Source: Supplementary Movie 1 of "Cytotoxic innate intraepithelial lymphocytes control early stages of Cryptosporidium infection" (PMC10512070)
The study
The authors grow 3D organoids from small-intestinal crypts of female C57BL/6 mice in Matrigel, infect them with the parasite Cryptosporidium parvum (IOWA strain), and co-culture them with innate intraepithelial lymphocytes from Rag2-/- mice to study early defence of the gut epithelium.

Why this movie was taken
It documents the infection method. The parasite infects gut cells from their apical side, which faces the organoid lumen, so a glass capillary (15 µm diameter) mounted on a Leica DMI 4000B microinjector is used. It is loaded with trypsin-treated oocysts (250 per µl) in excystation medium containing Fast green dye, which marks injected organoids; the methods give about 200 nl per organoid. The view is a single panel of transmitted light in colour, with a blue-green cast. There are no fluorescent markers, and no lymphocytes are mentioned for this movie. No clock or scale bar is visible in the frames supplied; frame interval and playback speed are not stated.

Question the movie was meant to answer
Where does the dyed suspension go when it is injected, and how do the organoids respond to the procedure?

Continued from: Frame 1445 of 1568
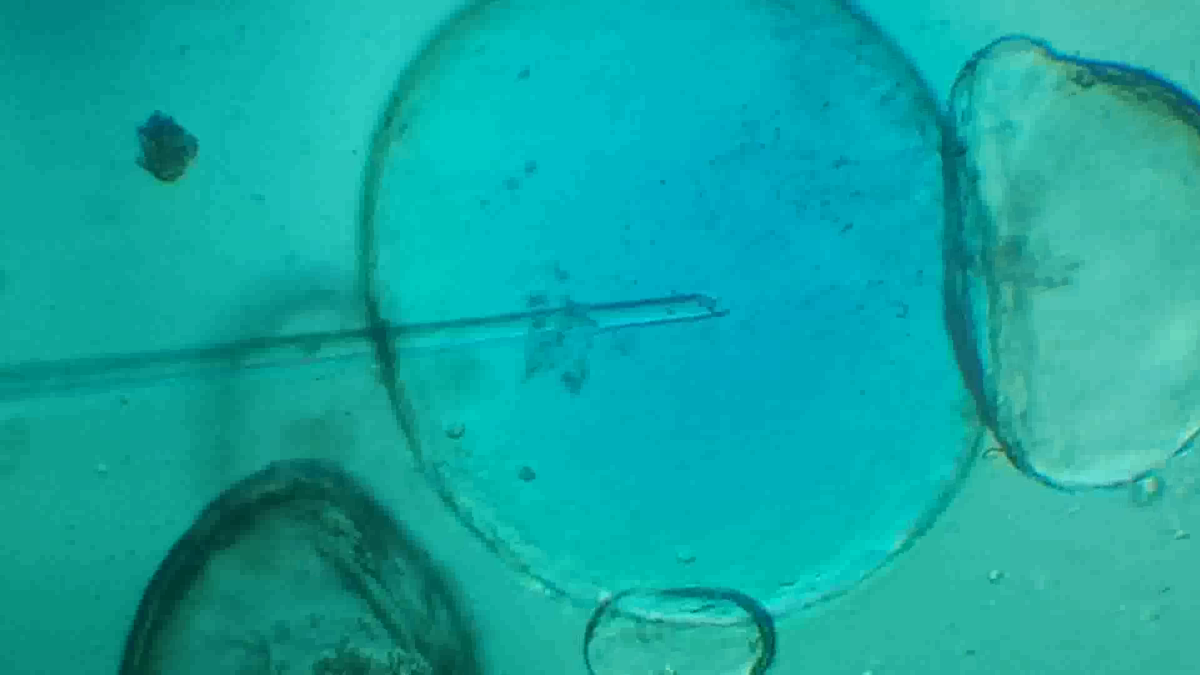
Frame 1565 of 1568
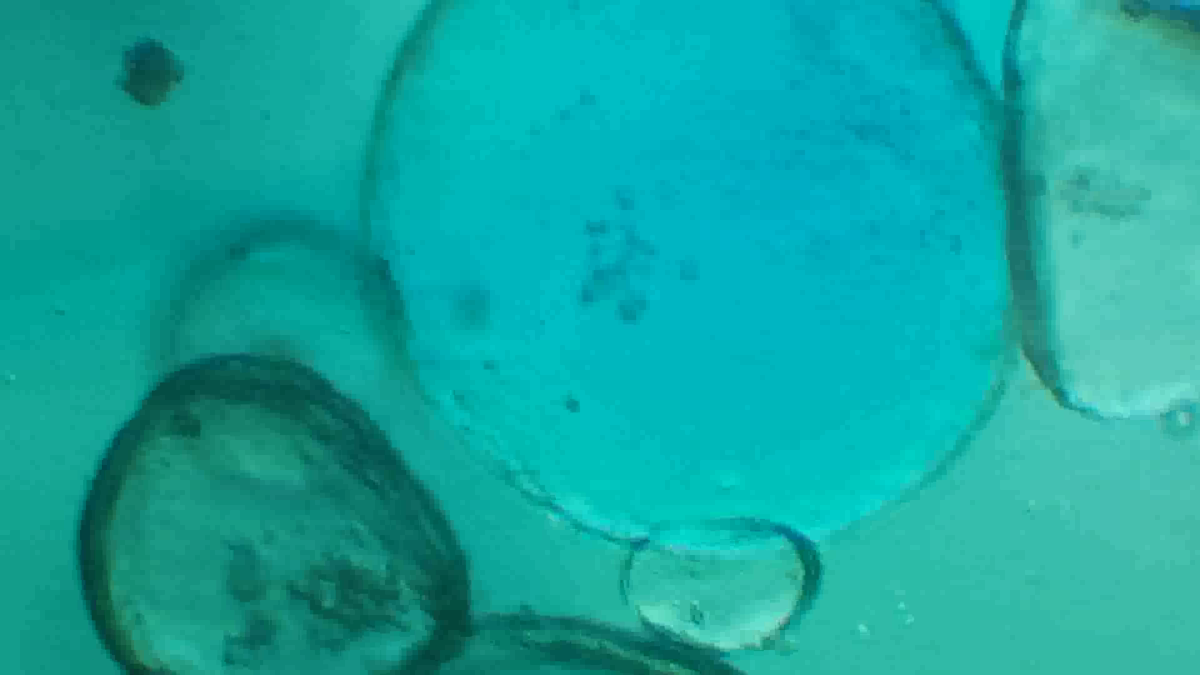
The injected epithelium survives withdrawal of the capillary as a full, closed sac. The glass holds still for roughly the first half of the interval, then leaves quickly, and the lumen keeps its dye without sagging or wrinkling. The hole therefore probably shuts at once, by elastic recoil of the stretched sheet and support from the Matrigel; this is too fast for cell-driven wound healing. A small dark spot remains where the shaft crossed. No plume escapes there, although an out-of-focus organoid overlaps the site and could hide a slow leak.

The near wall and surrounding organoids shift back toward the retreating glass, then partly rebound, suggesting that the matrix was dragged. The injected organoid appears several percent wider along that axis, probably reshaped rather than further filled, and meets its neighbour along a straighter contact. Its luminal clumps are not swept toward the hole, arguing against strong outflow. Fast green looks more even as mixing continues. The suspension is retained at the apical side, but the movie does not show oocysts, invasion or lasting barrier repair.

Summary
Each organoid is a sealed sac of gut epithelium whose apical side faces a fluid-filled lumen. No clock is shown, so times are frame numbers. The capillary starts in the matrix (frame 1), then drives the near wall into a deep cone without visibly opening it (181–265). The sheet stretches as one piece, while the retained luminal fluid makes the organoid bow against its neighbour. Between 271 and 274 the wall slips back along the glass, showing puncture. As the tip is partly withdrawn the organoid settles into an oval (289–357), smaller in outline than at the start, so some fluid was probably lost. It swells from about 420 as fluid enters. Its lumen tints faintly at first (573–733); a dye cloud becomes clear by 853, and Fast green deepens and spreads until filling nearly stops (1261–1445). The epithelium accommodates the volume by stretching, while the rim of the hole slips along the glass without visible dye escape. After withdrawal, by 1565, the organoid remains full and dyed. These fast changes are probably mostly passive mechanics.

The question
The dyed suspension goes into the lumen of the punctured organoid and stays there. Fast green gathers beyond the tip (853), fills most of the lumen (1049–1445) and persists after the glass leaves (1565), with no visible spread into the matrix or the neighbour. The organoid responds by denting (249), recoiling on puncture (by 281), swelling (477–1261, then hardly at all) and staying full after withdrawal, when it becomes slightly rounder. The movie answers the dye's destination and the immediate mechanical response clearly. It answers parasite delivery only partly, because oocysts cannot be told from other specks, and a sac of this size would hold fewer than ten at the stated dose. Invasion, cell survival and later barrier repair are not shown. Some clear fluid may have escaped at puncture, and a slow or hidden leak remains possible.

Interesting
First, the injected epithelium stretches greatly. After correcting for zoom, its mean diameter grows about one and a half times from just before inflation, and about 1.4 times from the first frame; its neighbours are dented and one is creased. Stretch could itself trigger stress or cytokine signalling and confound early defence readouts. I am confident of the swelling, but its signalling effect is a guess. Compare dye-only, parasite and uninjected organoids, including neighbours, for YAP localisation, calcium and cytokines.

Second, the puncture appears to close as the glass leaves. Elastic recoil and Matrigel could do this before cells repair the wound. I am moderately sure, since an overlapping organoid could hide leakage. Follow luminal fluorescent dextran for hours, with live actin and junction markers and varied matrix stiffness.

Third, specks stay concentrated on one side of the lumen while dye spreads (1445). Parasite exposure may therefore be uneven even in fully dyed organoids. The pattern is clear, but debris already lay on that side before dye arrived, so the specks' identity is not. Inject labelled oocysts and map them, then infection sites, in three dimensions.

